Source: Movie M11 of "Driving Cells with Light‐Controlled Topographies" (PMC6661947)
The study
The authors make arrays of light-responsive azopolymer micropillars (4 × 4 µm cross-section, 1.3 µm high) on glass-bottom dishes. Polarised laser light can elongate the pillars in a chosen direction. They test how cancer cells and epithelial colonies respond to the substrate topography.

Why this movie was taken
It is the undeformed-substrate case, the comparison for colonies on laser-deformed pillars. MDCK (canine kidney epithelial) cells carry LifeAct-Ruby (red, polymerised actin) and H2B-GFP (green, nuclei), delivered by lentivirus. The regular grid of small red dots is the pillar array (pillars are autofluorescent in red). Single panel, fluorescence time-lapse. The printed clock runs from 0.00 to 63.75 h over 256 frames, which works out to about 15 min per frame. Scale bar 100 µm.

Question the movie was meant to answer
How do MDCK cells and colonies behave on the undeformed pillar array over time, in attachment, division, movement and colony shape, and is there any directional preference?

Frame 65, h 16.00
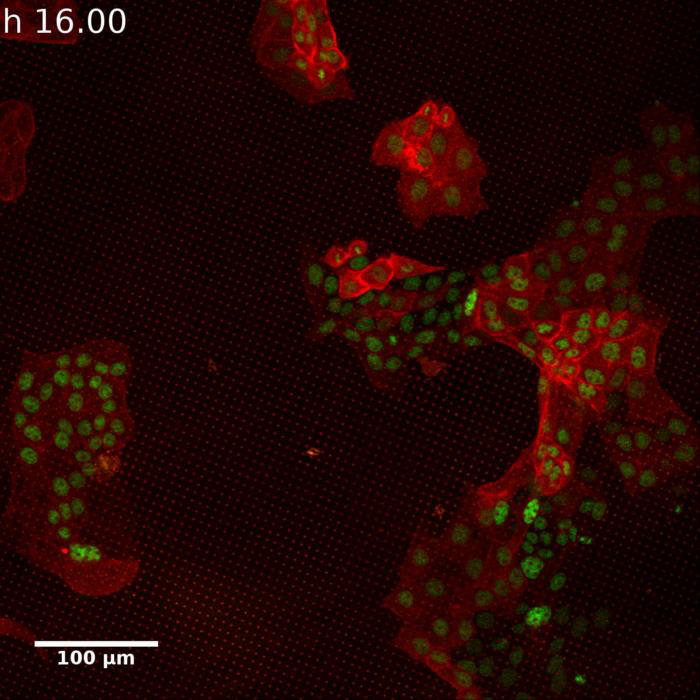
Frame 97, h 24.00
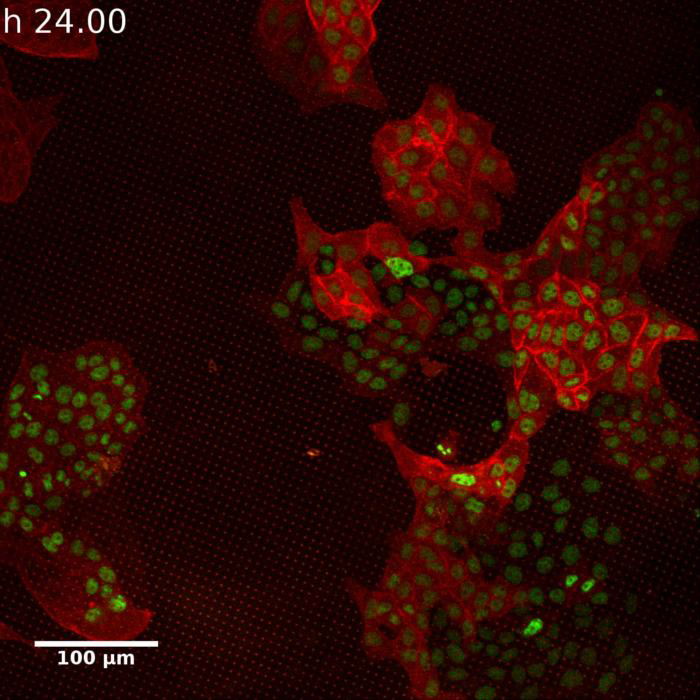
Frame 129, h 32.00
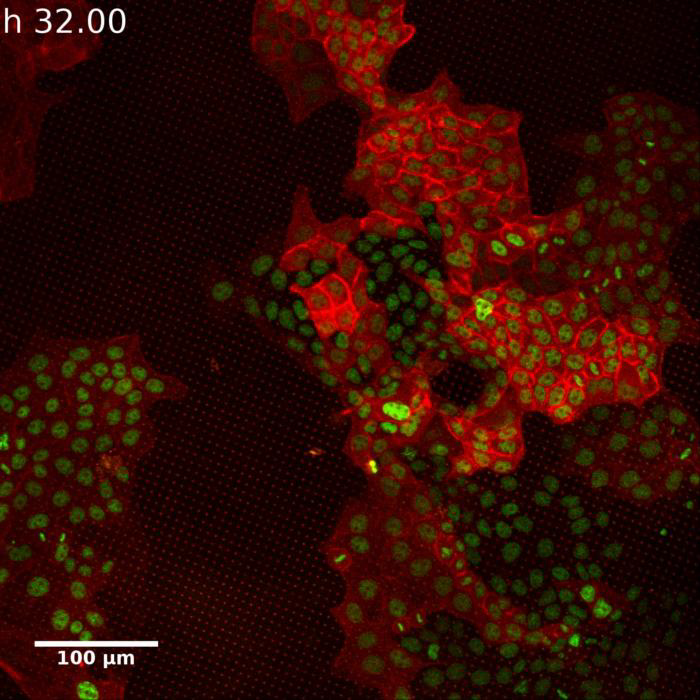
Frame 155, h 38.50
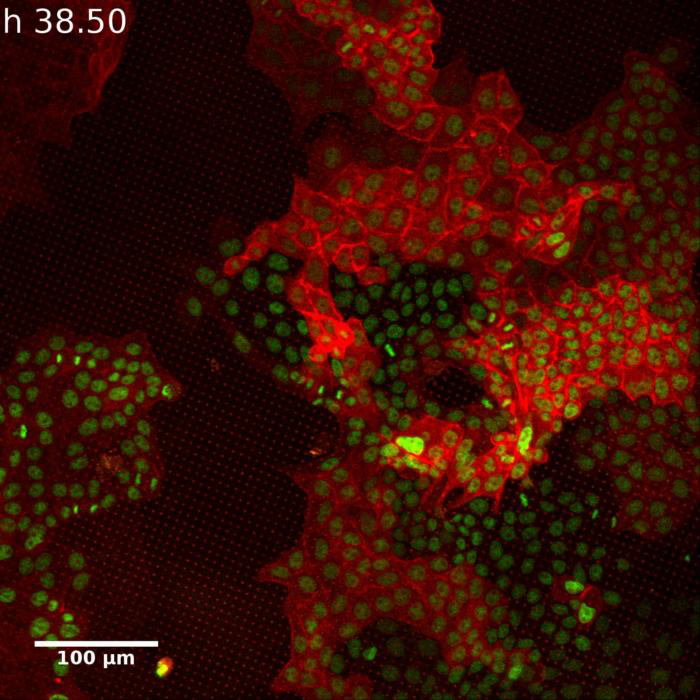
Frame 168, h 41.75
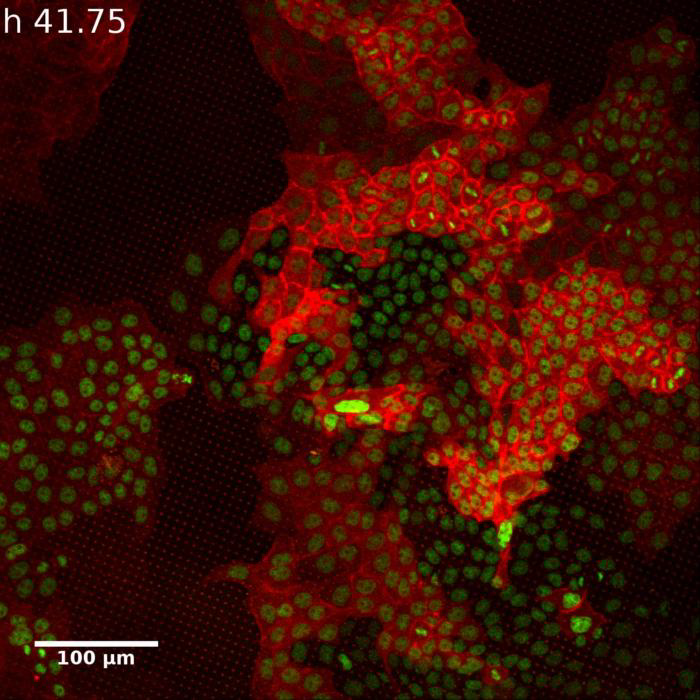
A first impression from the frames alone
A protrusion tip stays at nearly one substrate position for about 14 h and re-forms there after local mitotic rounding. Seen: in the fixed close-up, the pointed tip lies within roughly a few to 15 µm of one substrate position in frames 88, 95, 97, 103, 117, 124, 129, 132, 139 and 146, while the rest of the island changes shape. Around frame 110 the spike becomes a compact, actin-bright body, read in the notes as mitotic rounding, and a new spike then points to almost the same spot. Known: rounding cells can leave retraction fibres that guide daughter respreading. Inference: retraction fibres, deposited matrix or an unusually adhesive pillar may give the edge a positional memory. If so, the lattice could act by pinning edges locally even without giving a direction, which the notes did not consider.

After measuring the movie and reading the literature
Daughter cells regrow to the mother's old tip
A pointed kidney cell at a colony's edge rounded up to divide and its two daughters grew back to within about 2 micrometres of the old tip before settling slightly beyond it for hours, which fits a known "footprint memory" and shows no measurable tie to the pillars.

Two tests that the idea needs could not be run: no adhesion, fibre or matrix label exists, and there is no flat control. A third, whether mitosis brings an edge back better than any other retraction, came out negative when events were chosen by rule.

The first reader saw a pointed cell hold one spot for about 14 h and re-form there after rounding. The return is real, for one tip and one division; the 14 h is not. With pillar drift removed (at most about 3 px), the tip advances about 21 µm between frames 88 and 98 and then holds for about 2 h. At frame 107 it retracts, at 108 the cell is a sphere, at 109 two daughters lie along the lost spike. By 111-112 the new tip is within about 2 µm of the old one; by 113 it steps about 7 µm outward and holds for about 7.5 h, to frame 143.

Is the return special? Other edges in the movie also regain lost ground. A four-cell island rounds almost together and regains its outline in about 2 h. Ten hand-chosen edge mitoses all favoured the old footprint over distance-matched new substrate, against 7 of 11 hand-chosen other retractions. But among 51 retractions chosen by rule, 26 of 28 mitosis-like events and 20 of 23 others favoured it, with no difference in selectivity (p=0.54 at 2 h). Mitosis was called by brightening alone, which is imperfect, and mask flicker favours old ground. I therefore claim recovery of lost ground, not a stronger recovery after mitosis. On deformed pillars (M12) refilling is visible by eye only.

Is the dwell special? After division, yes, for this tip: of 1,660 overlapping detections only it and an immobile debris patch lasted 24 frames; before division it scored 2-11. It was picked because it looked still. Its position is no nearer to pillars than random points, so pinning by a pillar is unsupported, though one tip is a weak test. Tension from the two concave edges meeting at the spike is untested.

The source paper, in the text, Figure 3 and supplement legends read, does not report it. PMC7614879 states that daughters respread along retraction fibres into the mother's footprint; PMC4696517 shows MDCK daughters returning between pillars. What is left as new is one example with a dwell time.

Verdict: real return, overstated dwell, most likely (about 75%) known footprint memory; mechanism and any pillar role untested or unsupported.

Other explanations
1) General edge fluctuation: an edge that retracts for any reason re-advances over recently held ground, mitosis adding nothing. For: 20/23 non-mitosis-like retractions also favour the footprint and no difference is found. Against: this cell lost its whole protrusion, became a sphere and regrew to within 2 µm, in line with its division axis. About 20%, and it overlaps the favoured reading.
2) An unusually adhesive pillar or lattice pinning. For: longest-dwelling cell tip in the movie after division; the outward step of 7 µm is close to one period. Against: pillar distances no better than random, the tip crossed about three periods in the preceding 2.5 h. About 3% for the return; about 15% as a contributor to the dwell.
3) Tension between the two concave actin-rich edges meeting at the spike. Could explain the long dwell; not measured.
4) Plain outward growth. Against: distance-matched new substrate is covered less in 46 of 51 rule-selected events at 2 h. Mask flicker between frames would also favour the footprint, so this count is an upper bound.
5) Drift, focus, splice or segmentation. Drift at most 3 px, pillars visible, smooth series. Under 2%.

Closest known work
Nearest, opened: PMC7614879 (passages). States that retraction fibres give mitotic cells a memory of interphase shape and that daughters respread along them to re-occupy the mother's footprint, citing earlier work; scores shape similarity in MCF10A and its loss under oncogenic Ras. Same: footprint reuse in an epithelial line. Differs: isolated cells, no pillars, no colony edge. What remains here is only an example at an MDCK colony edge on pillars, with a dwell time for one tip.
PMC4696517 (opened, a check, passages): MDCK daughters return between tall confining micropillars; about confinement, not edge outline.
PMC4910015, PMC7521479 (not opened; abstracts): adhesion geometry and retraction as spindle cues.
PMC3504005 (not opened; abstract): silk topography guides epithelial sheets.
No paper on one edge tip pinned to a pillar came up.

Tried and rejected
Mitosis-specific footprint recovery: suggested by hand-chosen events, not upheld by rule-based selection, so dropped as a claim.
First automatic retraction lists were swamped by flicker of dim cells; montages used for hand choice.
Phase correlation on debris windows failed once cells arrived.
The first stationary-point ranking was topped by debris near (448,368), recognised in a check.
Topmost-pixel tip tracking fails from frame 144, so no dwell is claimed after 143.
Spans over 88-143 include the rounding and were not used.
M12 refill scores not used as numbers.

